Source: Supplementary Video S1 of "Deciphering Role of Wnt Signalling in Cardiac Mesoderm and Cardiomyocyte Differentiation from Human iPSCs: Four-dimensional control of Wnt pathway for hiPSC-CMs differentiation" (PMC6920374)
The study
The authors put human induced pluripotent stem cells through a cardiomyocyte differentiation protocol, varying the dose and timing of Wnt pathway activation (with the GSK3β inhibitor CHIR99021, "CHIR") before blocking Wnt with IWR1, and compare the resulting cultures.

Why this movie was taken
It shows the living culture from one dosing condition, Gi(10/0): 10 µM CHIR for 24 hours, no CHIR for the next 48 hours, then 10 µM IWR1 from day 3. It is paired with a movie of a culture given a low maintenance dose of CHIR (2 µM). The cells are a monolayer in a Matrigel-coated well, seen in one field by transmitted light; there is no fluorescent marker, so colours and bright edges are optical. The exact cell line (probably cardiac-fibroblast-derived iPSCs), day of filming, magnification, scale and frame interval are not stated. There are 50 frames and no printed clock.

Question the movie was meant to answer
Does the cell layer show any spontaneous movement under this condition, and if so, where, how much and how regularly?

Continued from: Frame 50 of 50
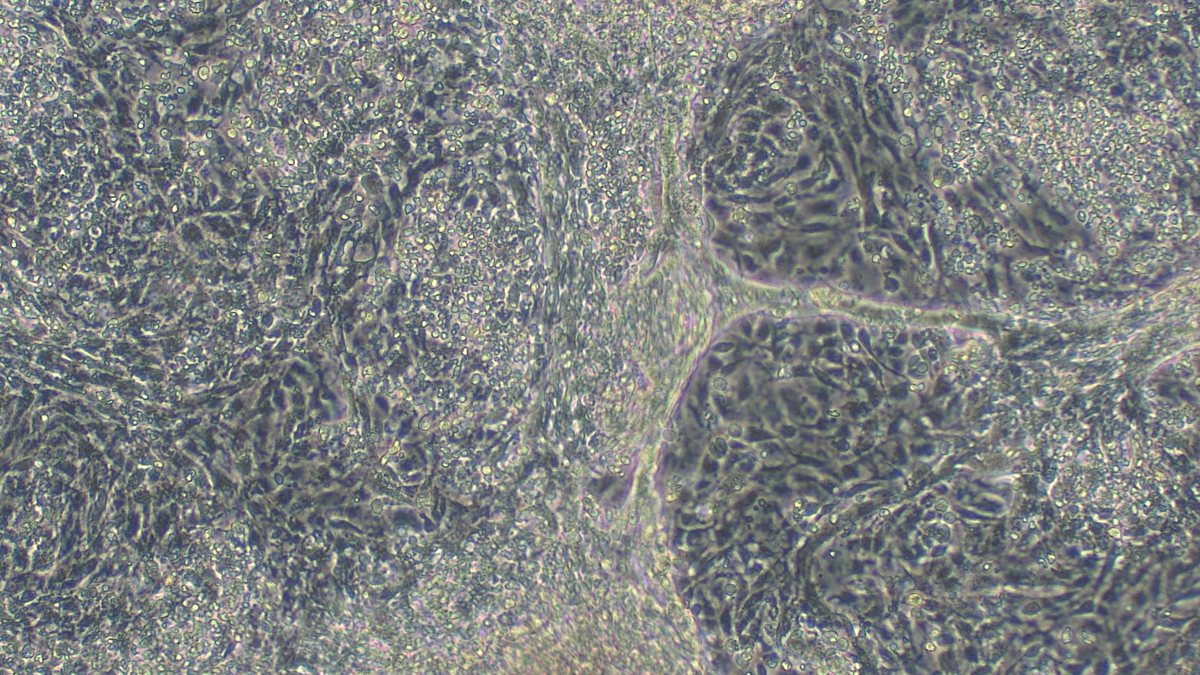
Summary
The dense, multilayered ridge and cord of this iPSC-derived culture beat spontaneously, while the two thin islands of flattened cells beside them stayed almost still. Contractions began near frames 2, 18, 33 and 49, each time with the lower ridge stirring first where the frames resolve it. Each complete beat had two phases. First the lower ridge and the cord junction moved toward each other, and the cord was drawn toward the lower island, peaking near frames 4, 19–20 and 35–36 and exposing a rounded border cell. Then the junction and cord swung back past their resting place toward the upper island, reaching that extreme near frames 8, 23–24 and 39–40. A slow return followed, ending near frames 13, 28 and 44, and true rest was short (frames 14–16, 28–32, 44–47). The movie ended during the fourth stroke. The likely mechanism is pacemaker-like depolarisation, calcium entry and store release, sarcomere shortening, then calcium clearance and relaxation, with gap junctions coordinating the tissue. Known biology supplies these steps; the unlabelled frames show only the resulting motion.

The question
Yes, the layer moves spontaneously. Movement is clear in the ridge, cord junction, adjoining strip, cord and its far end, with smaller motion in the patch below the far end and in a dense patch on the opposite side of the ridge from the islands. About two fifths of the field shifts visibly or measurably in each beat. The islands and a refractile dense patch beyond the upper island show almost none. The junction swings about half a rounded cell's diameter from one extreme to the other. Onsets are about 15–16 frames apart, and movement, including the slow return, fills roughly two thirds of each cycle. Beating is nearly regular over three complete cycles, but a few frames seem to be skipped, so this holds only to a frame or two. Frames 17–18, 32–33 and 48–49 show onset best; frames 8, 23 and 39 show the swing past rest. The movie answers the question clearly for presence and place, but only partly for amount and rhythm, because scale and frame interval are unknown. It cannot give cardiomyocyte yield or compare CHIR doses.

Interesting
First, every complete beat overshoots rest. Passive recoil should not do this in heavily damped tissue, so muscle nearer the upper island is probably pulling, or relaxing, later than the lower ridge. Multiphasic motion of this kind is known in iPSC-cardiomyocyte monolayers on rigid surfaces, with uniform action potentials (PMC9299844). The overshoot is certain, its cause is not. Calcium imaging with sarcomere-length tracking, and a repeat on soft hydrogel or after detaching the layer, would test it.

Second, the lower ridge moved before the junction (frames 2–3, 33–34 and 49–50) and also reversed before it. This could mark a nearby pacemaker site, or stronger muscle tugging the junction. The order is repeatable, its cause uncertain. Fast voltage or calcium imaging, with and without a myosin inhibitor such as blebbistatin, would separate them.

Third, flattened island cells stayed put beside moving tissue, and the cord moved with every beat but may be active muscle or a passive, tendon-like strand. Calcium imaging followed by troponin T, vimentin and connexin 43 staining would identify the island cells. Cutting the cord with a laser, then checking whether the detached part still contracts and fires calcium transients, would settle its role.

